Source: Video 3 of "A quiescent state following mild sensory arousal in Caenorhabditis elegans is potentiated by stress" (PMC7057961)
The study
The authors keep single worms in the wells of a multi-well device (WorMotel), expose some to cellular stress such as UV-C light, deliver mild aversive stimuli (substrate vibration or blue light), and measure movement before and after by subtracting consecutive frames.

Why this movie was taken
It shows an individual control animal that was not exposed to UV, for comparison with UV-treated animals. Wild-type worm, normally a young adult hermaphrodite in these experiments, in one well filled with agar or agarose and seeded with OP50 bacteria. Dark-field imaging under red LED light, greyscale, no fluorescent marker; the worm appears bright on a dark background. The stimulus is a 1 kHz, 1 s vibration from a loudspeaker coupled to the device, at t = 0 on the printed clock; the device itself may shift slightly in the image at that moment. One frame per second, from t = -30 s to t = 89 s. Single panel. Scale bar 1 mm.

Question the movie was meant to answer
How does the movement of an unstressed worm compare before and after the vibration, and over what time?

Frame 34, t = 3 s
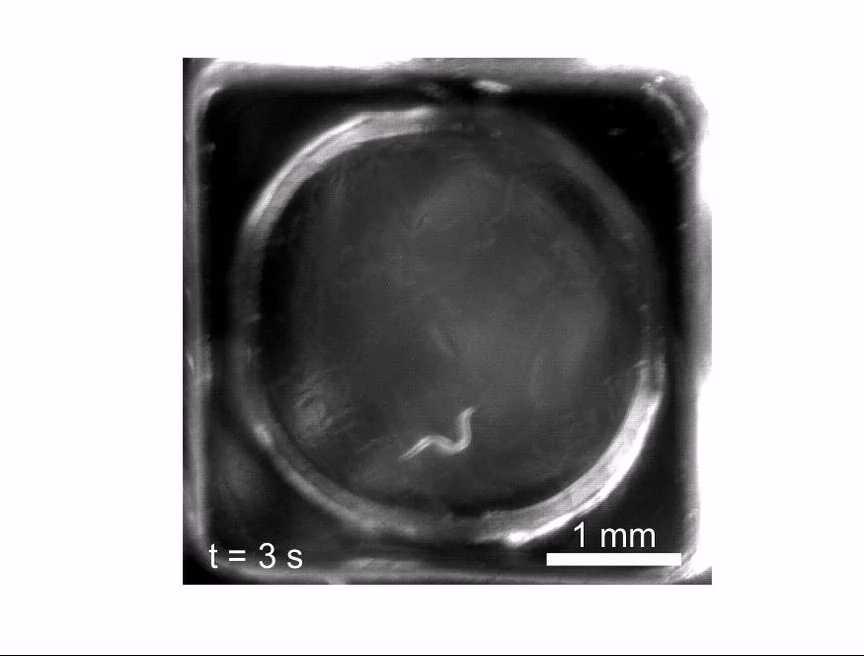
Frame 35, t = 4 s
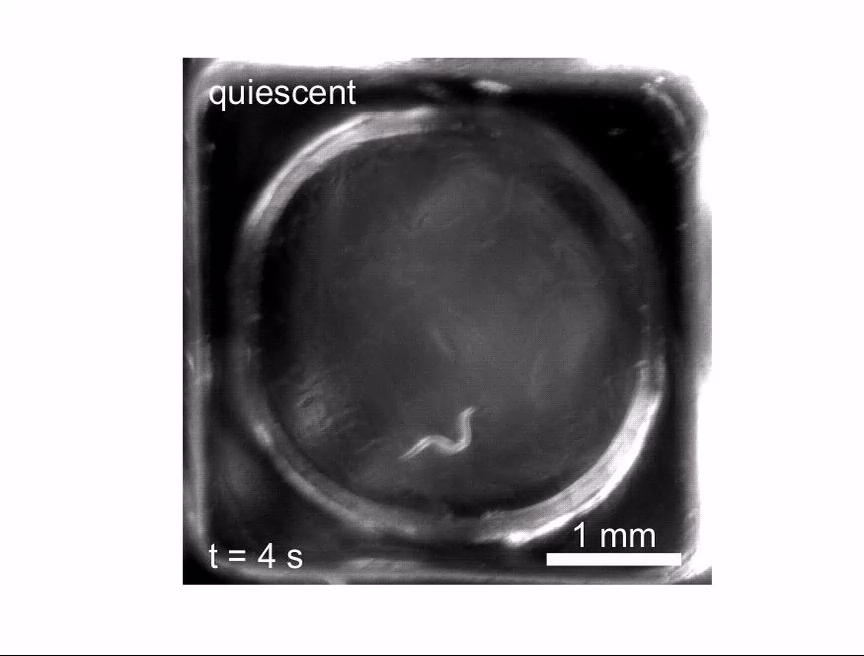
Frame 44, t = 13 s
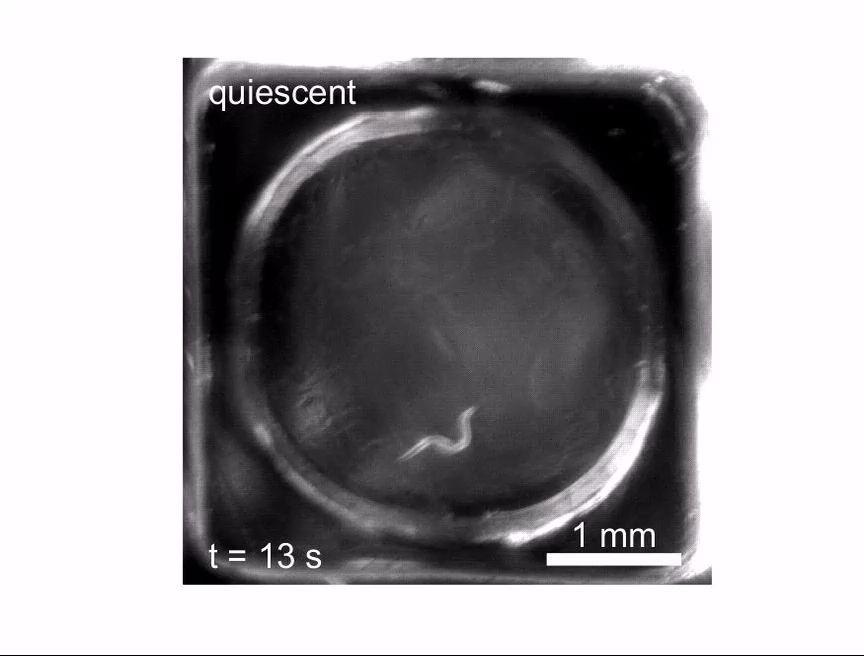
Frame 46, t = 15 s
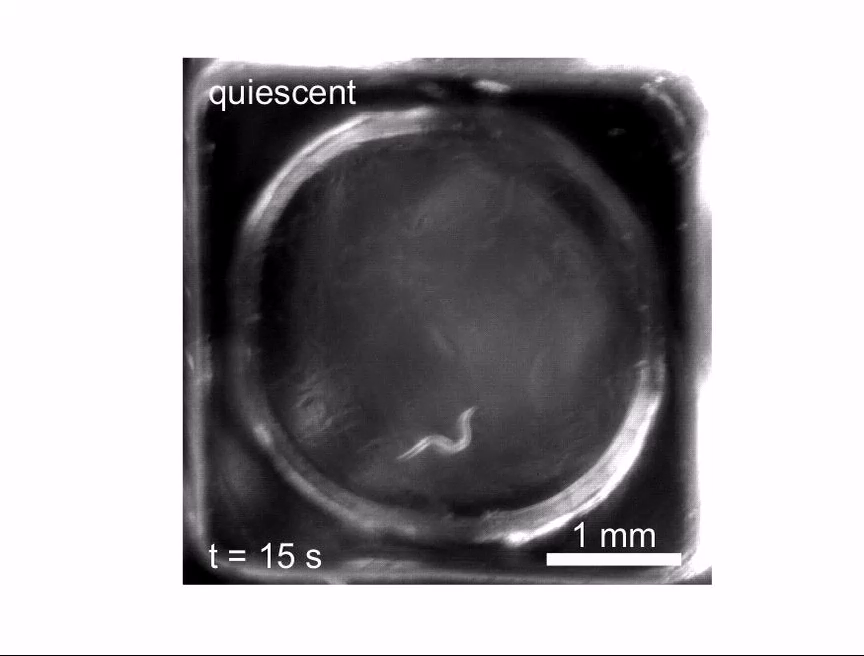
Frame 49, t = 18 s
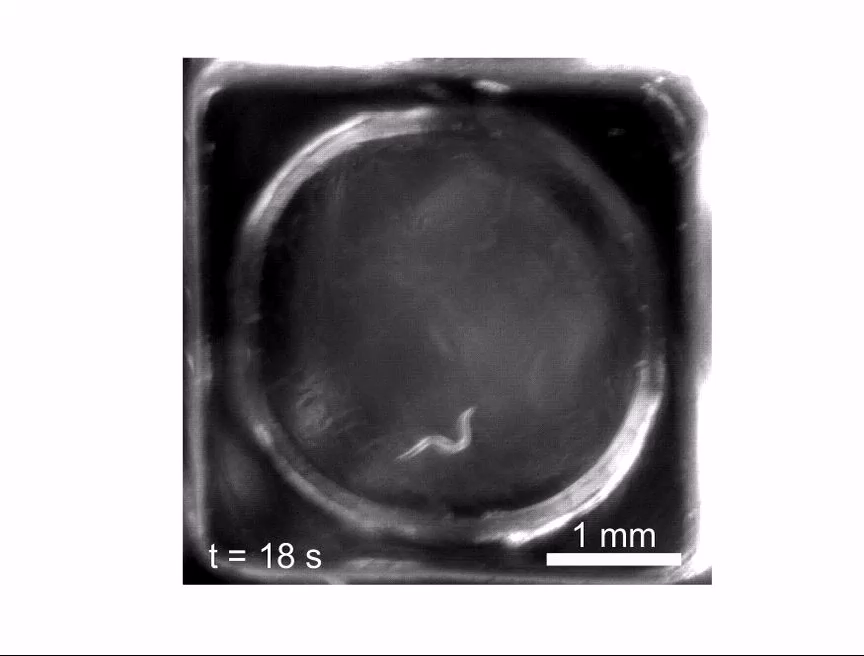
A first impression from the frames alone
A mild vibration is followed by a burst, then about 15 s of near-complete stillness in an unstressed worm. Seen: the worm travels about 0.4 mm between -1 and 2 s, then holds one posture from about 3 to 18 s. The 'quiescent' label is on at 4-13 s and again at 15-17 s, and it is absent from every baseline frame shown. Movement therefore does not decay from high back to baseline; it drops below baseline first. Background knowledge would lead one to expect arousal by a mild aversive stimulus to prolong movement, and quiescence to need UV damage. Inference: the stimulus may itself recruit an active inhibitory state, for example RIS with FLP-11 release, which stress might lengthen rather than create. A defensive freeze or a chance pause in one animal is not excluded.

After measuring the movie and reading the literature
Unstressed worm bolts, then freezes fifteen seconds
After a one-second vibration, one of the two filmed undamaged worms moved about 0.4 mm and then held almost perfectly still for about 15 seconds; this is the behaviour the paper itself names "post-response quiescence", and the movie was published to show it.

What cannot be shown comes first. There is no population of mock-stimulated unstressed worms in these files, and the paper's own test found no significant increase in quiescence in controls. The claim is therefore about one episode in one worm.

In that worm the observation is right. A worm startled by vibration might be expected to move more and then settle back. This one moves about 0.4 mm around the stimulus and then stops: from 3 to 18 s it shifts by 9 um while holding its posture. Pixel changes total 26 over the 15 s stop, against at least 1,879 in any 15 s stretch before the stimulus and 4,505 in any after it. None of 67 mock stimulus times in the same movie is followed by as much stillness, though these overlap heavily. Repeated frames and drift are excluded. Against this, the baseline worm already paused often, the stop fragments at the paper's stricter threshold, and movement begins in the frame stamped -1 s.

Of the two unstressed worms filmed, one freezes and one (Video 2) keeps moving throughout. The one UV-treated worm (Video 1) freezes too, for about 27-29 s. In Video 4, all four wild-type wells fall still after moving, but only two were clearly moving before, and unc-31 wells are also still, so it adds little. Clips were chosen by the authors; these counts are not frequencies.

The paper already reports this. It names the behaviour post-response quiescence, says it occurs at low frequency in unstressed animals, and captions this very movie as an example in a non-UV control. Its no-UV trace shows a small rise, not significant by the authors' measure; controls in Fig. 3 lie near zero in most bins.

The mechanism is untested in this worm. In EGF-overexpressing animals the behaviour needs touch receptors, ALA, RIS and neuropeptide processing and release, and animals remain responsive. The nearest independent paper opened, PMC6736843, shows that artificial RIS activation stops worms with posture held, through GABA and FLP-11. Extending this to unstressed worms is inference. That stress lengthens the stop is not shown either: one UV worm against one control cannot say so, and the paper's claim is about frequency.

I put a stimulus-linked stop at about 75%, with a chance pause in a selected clip as the main rival. The finding is sound but is the paper's own result, so it scores low.

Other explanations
1. Chance pause in a dwelling worm, about 20%. For: brief pauses in baseline, two later labelled 4 s pauses, clip chosen by the authors, 1 of 2 controls only, control effect not significant. Against: the still run (15 frame pairs at threshold 15) is three times the next longest (5), starts as the burst ends, and is unmatched at 67 mock times. The paper's bout alignment (Fig. S4) does not reproduce PRQ, but it used UV and EGF animals, not unstressed ones. 2. Burst was spontaneous, starting at -1 s, about 5% (the stop is then also unlinked). For: high activity at t = -1. Against: the largest movement is at t = 0, and a 1 s stamp error would explain it. 3. Imaging artefact, <1%: excluded by checks. 4. Low arousability or sleep: cannot be tested here; in EGF worms the response to a second stimulus is not reduced. 5. Defensive freezing is a function, not a competing mechanism; the authors favour it.

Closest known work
PMC7057961 (opened; source): same behaviour and same movie; nothing in the observation is left as new. PMC6736843 (opened, passages; nearest independent paper): optogenetic RIS activation stops locomotion with posture held, through GABA and FLP-11; same look, but artificial activation instead of a vibration. PMC12205622 (abstract in search; opened, one passage): fungal trapping induces quiescence involving mechanosensation, ALA and RIS; sustained trapping, not a 1 s vibration. PMC4273442 (search abstract only, not opened): in lethargus larvae, under weak or no stimuli, extended motion is followed by extended quiescence; the source could not replicate its short-term increase after vibration. Left as new: nothing observed; only the untested question whether RIS/FLP-11 drives the rare stop in unstressed adults.

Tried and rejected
Whole-well activity included clock text and codec fluctuation and hid the stillness; replaced by a worm-region measure with background control. First label box misplaced, fixed in a check. Scale-bar detection failed (180 px in a check is the search width; none found). At threshold 5 the compressed movie breaks the stop into short runs, so 8-15 were used too. In the UV worm the mock test fails to separate well at threshold 15 (real 1.00, mock maximum 0.93). Video 4 well positions were estimated from the contact sheet and only threshold 15 was used, so weak movement may be missed; it cannot discriminate WT from unc-31. Device shift as a marker of stimulus time: sought, not found.

